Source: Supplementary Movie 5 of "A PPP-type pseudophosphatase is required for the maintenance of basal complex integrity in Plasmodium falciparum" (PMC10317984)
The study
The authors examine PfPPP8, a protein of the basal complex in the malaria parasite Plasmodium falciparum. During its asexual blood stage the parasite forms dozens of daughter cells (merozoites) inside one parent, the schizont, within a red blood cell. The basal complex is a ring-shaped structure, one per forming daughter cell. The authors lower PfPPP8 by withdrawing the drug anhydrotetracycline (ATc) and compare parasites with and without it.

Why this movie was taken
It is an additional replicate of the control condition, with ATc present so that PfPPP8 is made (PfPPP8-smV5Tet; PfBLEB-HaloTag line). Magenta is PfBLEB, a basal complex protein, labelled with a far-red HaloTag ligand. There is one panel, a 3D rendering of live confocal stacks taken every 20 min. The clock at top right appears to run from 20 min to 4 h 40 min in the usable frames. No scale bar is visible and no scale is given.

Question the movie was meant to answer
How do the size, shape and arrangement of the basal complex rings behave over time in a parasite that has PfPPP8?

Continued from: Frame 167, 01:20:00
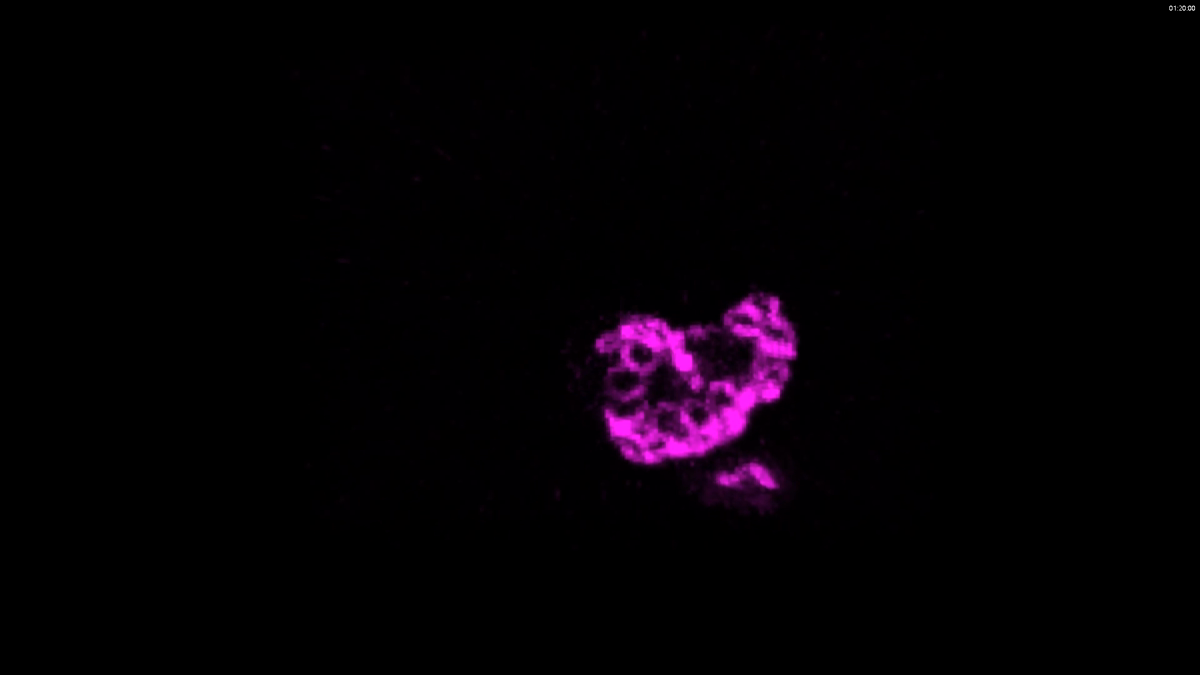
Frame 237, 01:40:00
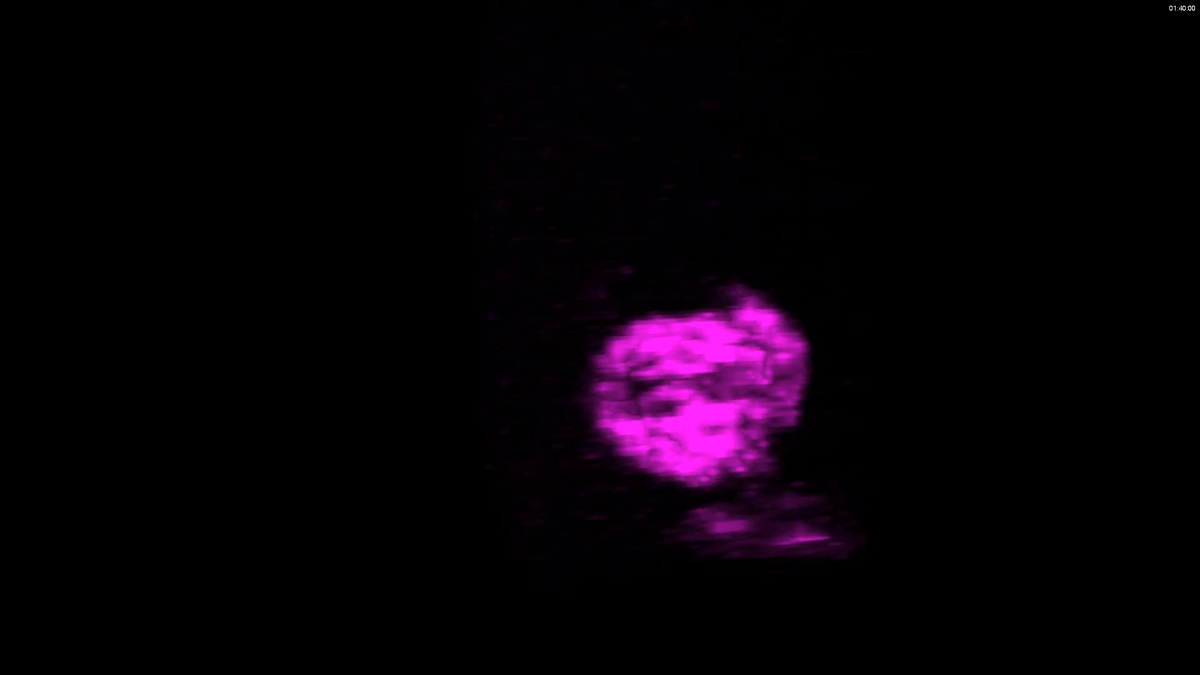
The basal complexes are still open at 1 h 40 min, so the daughters of this control schizont have not been pinched off together. Before the turn, several PfBLEB rings keep dark centres, including clear ones in the lobe beside the notch, with diameters broadly like those at 1 h 20 min. The filled, streaked look that follows comes from turning the rendering and blur along the optical axis, not from contraction.

The notch closes over during this turn as ring-bearing layers at other depths cover it. It is therefore probably a local indentation among the daughters, and my 1 h note overstated its independence from viewing angle.

A compact PfBLEB body is again round and filled between open rings, and it stretches into a bar on turning without showing a centre. This revives the very small ring or PfBLEB accumulation, although its new position means it may not be the earlier body. The neighbouring parasite shows only weak spots, probably because a different part is sampled.

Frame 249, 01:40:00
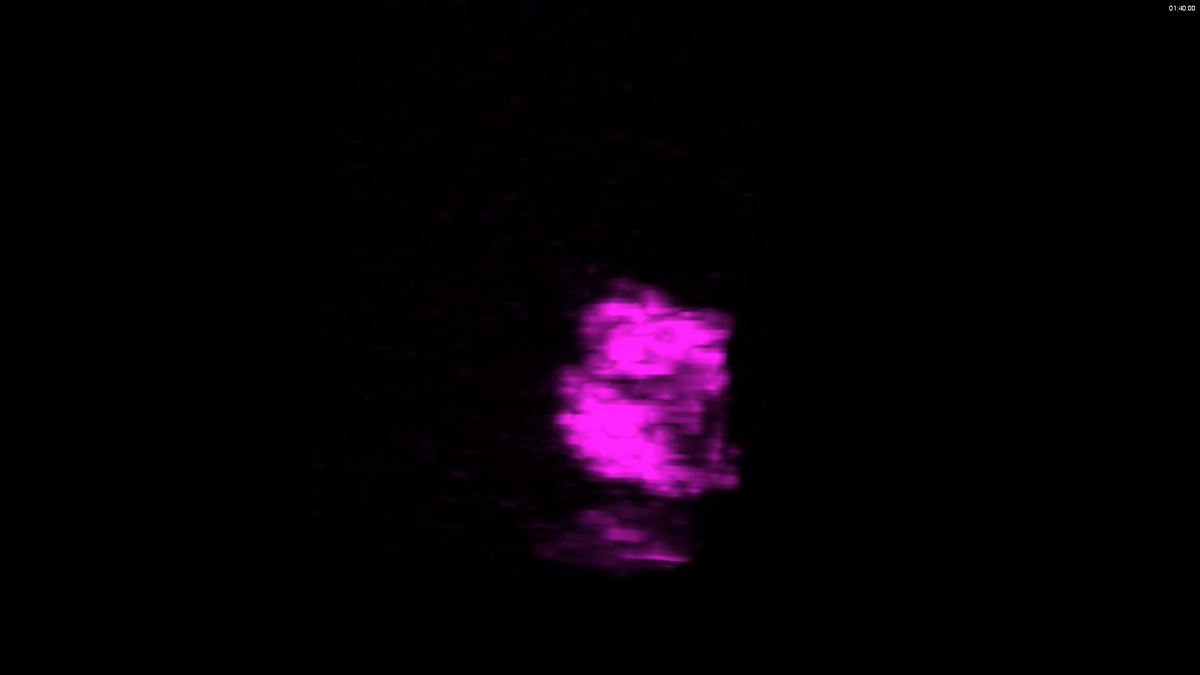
The parasite is still at 1 h 40 min, so PfBLEB reports no widening or contraction; the turn instead shows how much of the schizont is being sampled. One flank lines up into a straight edge that the neighbouring parasite and the faint background share, then opens out again as the turn continues. Two separate cells and the background between them would hardly end on one plane by biology alone, so this is the end face of the imaged stack, the same kind of cut seen at 40 minutes. Some daughters may therefore lie unseen beyond this face.

Past edge-on, a PfBLEB-poor pocket with a thin labelled border appears near that face, supporting a shell of daughters around an interior. In the upper layer, a small ring regains a dark centre, so at least that basal complex is open. The notch returns between upper and lower lobes, as expected of an indentation visible only from some angles.

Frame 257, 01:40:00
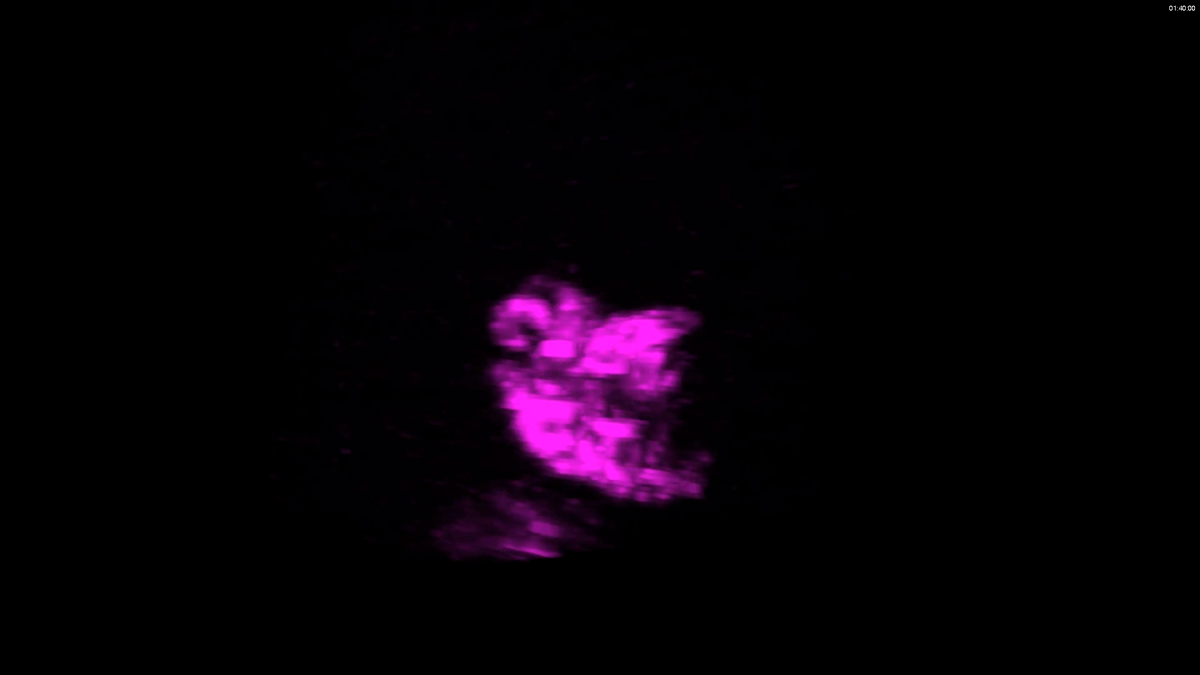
The parasite is still at 1 h 40 min, so PfBLEB reports no ring widening or contraction; the turn only uncovers basal complexes that were overlapped. A large ring at the edge of the upper lobe swings clear and shows a dark centre, so this daughter's base is still open. Its wall is strong over the top and weak on the side facing its neighbours, making it look like a C. Uneven PfBLEB or tilt and blur are likelier than a broken ring, because a single view cannot show a break. In the lower lobe another ring regains a small dark centre, while the small upper ring noted before loses its own, as tilt would produce.

A compact PfBLEB body beside the large ring separates as a short filled bar, so it is a distinct structure, but an edge-on ring and an accumulation both remain possible. The thin border of the PfBLEB-poor pocket fades into scattered faint signal, so my last note probably overread it as a shell of daughters.

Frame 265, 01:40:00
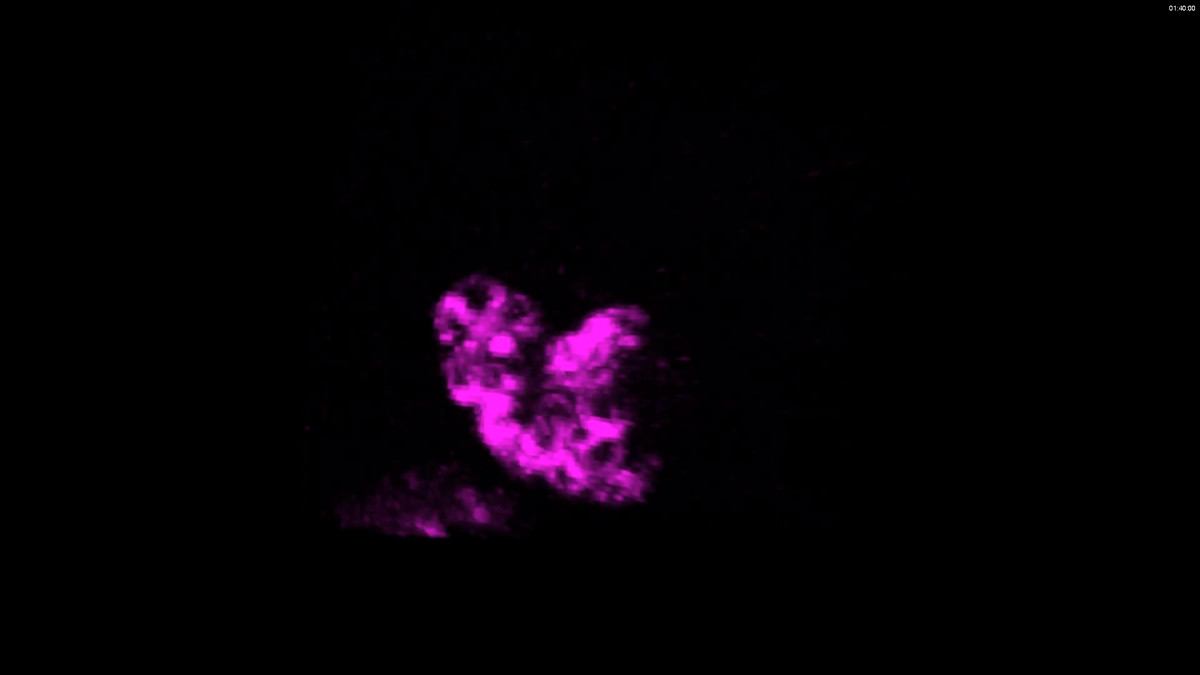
The parasite is still at 1 h 40 min, so PfBLEB reports no ring growth or contraction; as the rendering turns back toward face-on, filled masses resolve into open basal complexes. In the upper lobe, a second dark centre clears beside the C-shaped ring, and in the lower lobe a ring that looked almost solid opens into a clear loop. More daughters are therefore open at their bases than the tilted views suggested. The C-shaped ring's wall is still patchy, so uneven PfBLEB remains possible.

The compact PfBLEB body shortens from a bar to a round, filled spot without gaining a centre. A tilted ring of normal size should have opened as its neighbours did, so a very small ring or an accumulation is now likelier.

The notch widens into a cleft reaching the PfBLEB-poor middle, where a faint arch, perhaps a weakly labelled ring, appears. My description of the notch as a local indentation probably understated its depth.

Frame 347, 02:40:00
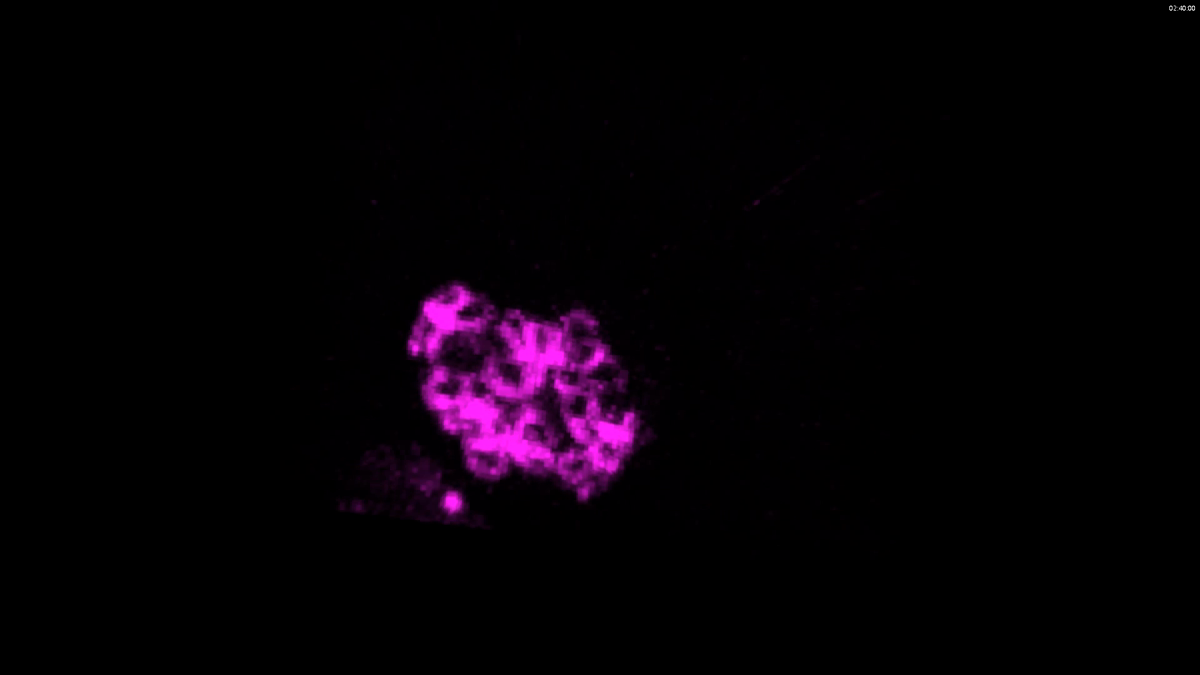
The basal complexes remain open through 2 h 40 min, an hour after the last time point described, so this control schizont is still holding its daughters before closure. PfBLEB rings with dark centres and mostly continuous walls can be found at 2 h, 2 h 20 min and 2 h 40 min, with no general shift to smaller rings or dots. Diameters vary, with a large loop near smaller ones at 2 h 20 min. Tilt could explain this, or daughters may differ slightly in progress.

The arrangement changes more than the rings do: the deep cleft still present at 2 h is replaced by gaps elsewhere at 2 h 20 min and is only shallow by 2 h 40 min. The schizont probably rolls or its daughters shift, so rings cannot be matched.

At 1 h 40 min face-on, the faint arch resolved into a ring, supporting a weakly labelled basal complex. The compact filled body cannot be identified afterward. The neighbouring parasite now shows one bright PfBLEB spot but no clear rings, so its stage remains uncertain.

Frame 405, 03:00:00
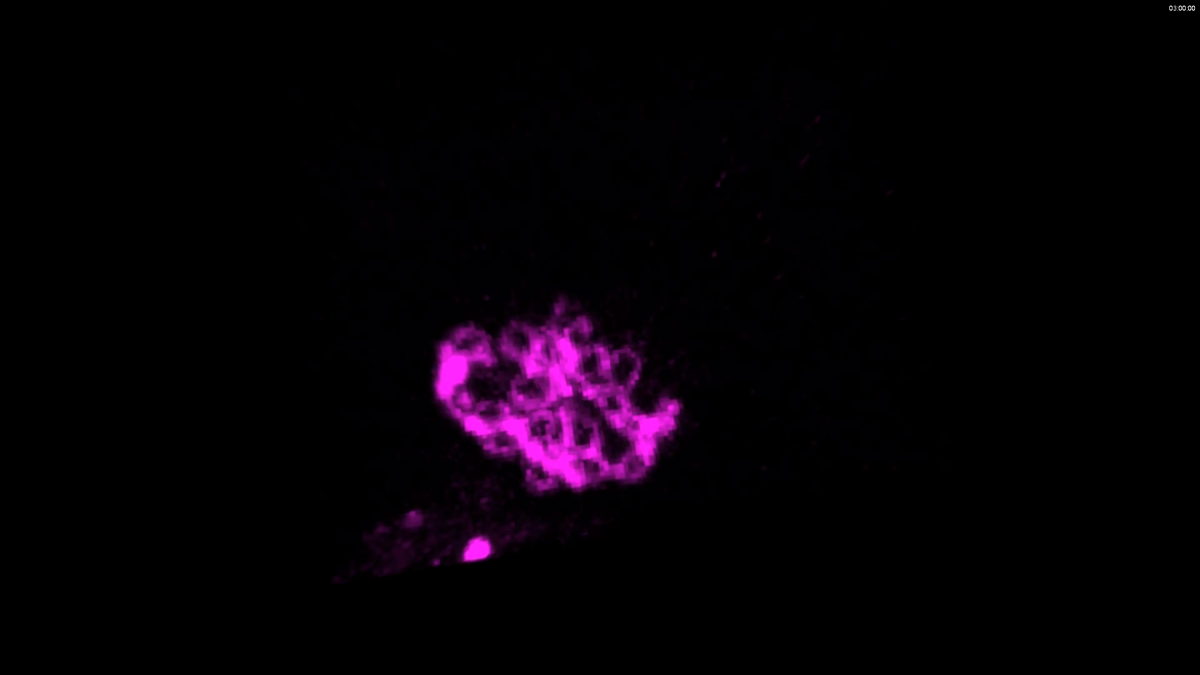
The basal complexes are still open at 3 h, so the daughters of this control schizont have not closed off at their bases. Many PfBLEB rings keep dark centres, and one on the flank away from the large dark space stands out as a thin-walled, complete loop. Ring walls look finer than at 2 h 40 min, which could mean the rings are stretching slightly, but a small change in tilt or depth would look the same, and diameters remain broadly similar.

The arrangement is better preserved than over earlier intervals: the large PfBLEB-poor space, the dense patch beside it and the central bright streak all seem to persist, so the schizont probably rolled only a little. The dense patch is probably overlapping or tilted rings, since neighbouring complexes show no shared collapse. A wedge-shaped gap lined by PfBLEB is now clearer opposite, either space between daughters or an obliquely seen ring.

The neighbouring parasite keeps its single bright spot amid weak, diffuse signal. The spot's persistence argues against noise, but its identity is unknown.

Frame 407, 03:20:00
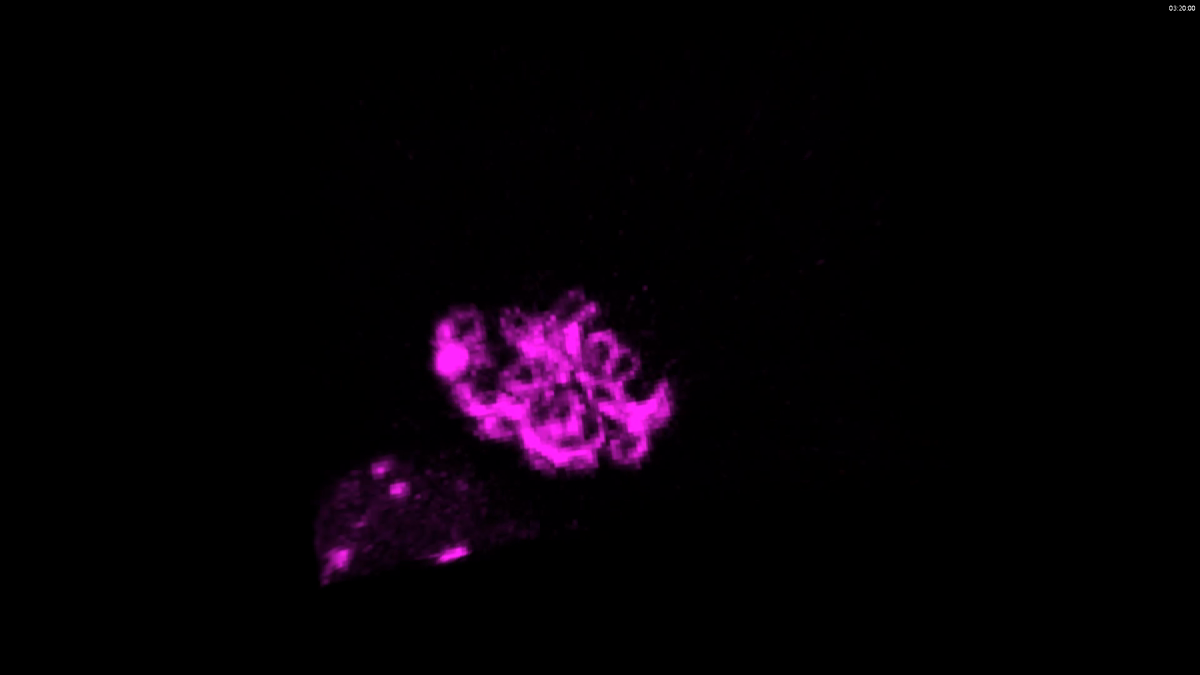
The basal complexes are still open at 3 h 20 min, so this control schizont has not yet closed off its daughters. Two adjoining PfBLEB rings on the flank away from the large dark space probably correspond to the pair there at 3 h and keep their dark centres. The outer one no longer looks so thin-walled, which weakens my suggestion that rings were stretching.

The daughters or the whole schizont shifted modestly: the large PfBLEB-poor space now opens outward between two groups of rings, while the wedge-shaped gap narrows and rings along the lower border merge into a thick arc, probably by tilt and overlap. The dense patch has become a compact, round, filled body beside an open ring, so an accumulation or one very small ring is now likelier than the overlap I proposed.

The neighbouring parasite now shows several separate PfBLEB spots in diffuse signal. They could be small, early basal complexes in a younger schizont, but more of the cell may simply be in view.

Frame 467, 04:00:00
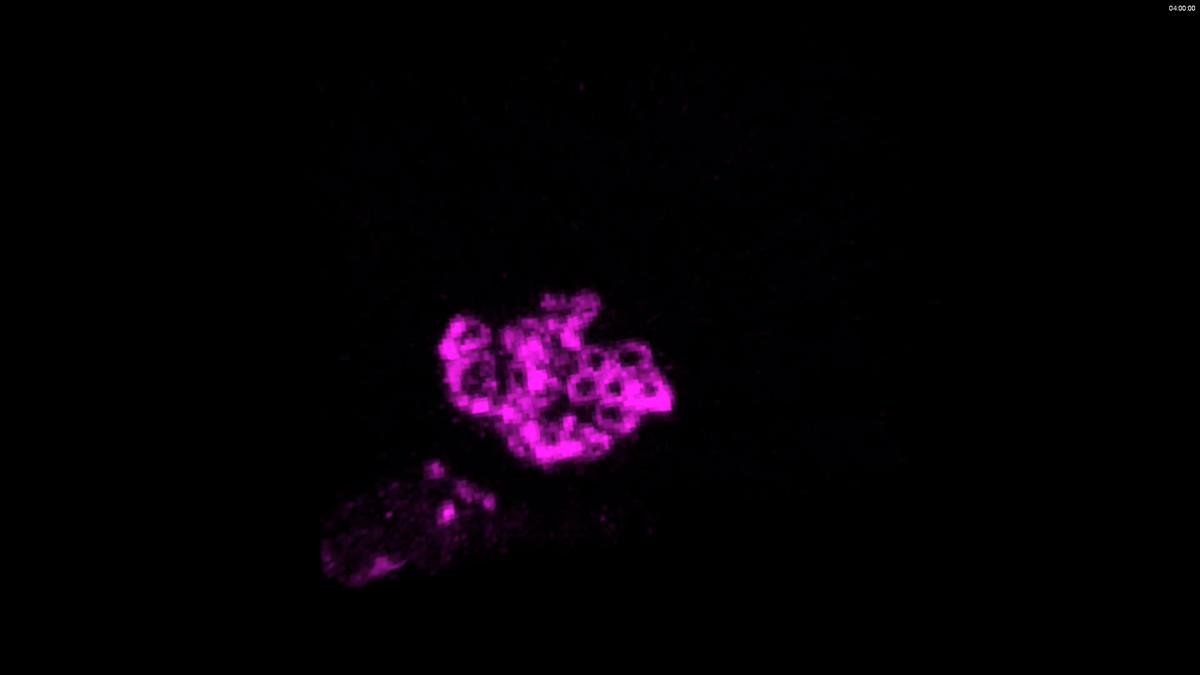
The basal complexes are still open at 4 h, but those on the flank away from the large PfBLEB-poor space now look more uniform. Where two rings adjoined at 3 h 20 min, about half a dozen small, round, dark-centred PfBLEB loops lie side by side, several already resolvable at 3 h 40 min. Their diameters match those of clear rings over the previous hours, so early contraction is not supported; a layer of daughters has more likely turned face-on, and no ring has visibly closed.

The compact filled body loses its round outline by 3 h 40 min and is gone as a separate spot at 4 h, leaving a thick-walled patch beside an open ring. That weakens my accumulation or tiny-ring reading and makes overlapping or tilted walls plausible again. Below it, a larger, dim-centred loop borders the shrunken space; it could be one wide ring or several daughters enclosing a gap.

In the neighbouring parasite, PfBLEB spots and a bright cap briefly surround a dark centre at 3 h 40 min, perhaps early basal complexes around its interior, but only scattered spots remain at 4 h.

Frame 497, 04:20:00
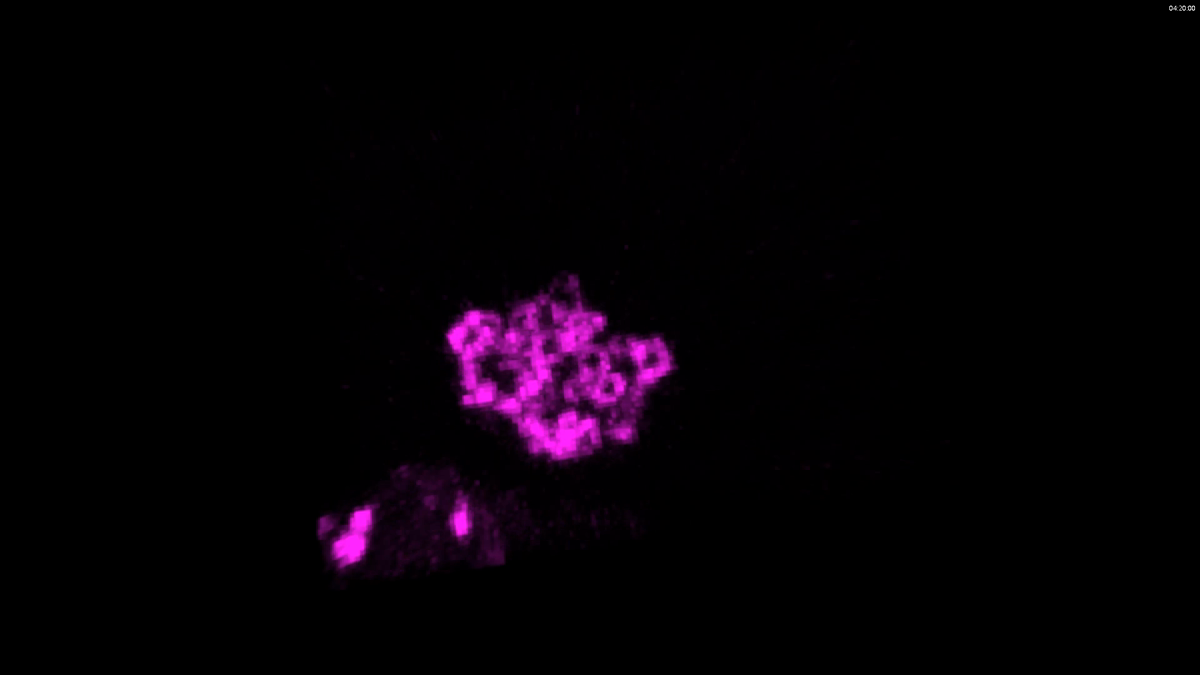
The basal complexes are still open at 4 h 20 min, and this control schizont shows no shared closure of its daughters. Fewer loops are clear in the layer of small rings seen at 4 h, but a bright one at the outer edge and at least one farther in keep dark centres, and clear rings are close to their earlier diameters. This fits a layer briefly turned face-on rather than one starting to close. The ring-bearing groups now make a more lobed outline, so daughters may have shifted relative to one another, or the schizont rolled.

The larger loop persists with a darker but irregular centre, which suits several daughters around a gap better than one wide ring. The lower arc is now a dense, lumpy mass, most simply overlapping or tilted rings.

In the neighbouring parasite, PfBLEB is concentrated in a few bright, filled bodies. That fits poorly with many evenly spaced early rings, although clustered, unresolved rings or an accumulation remain possible.

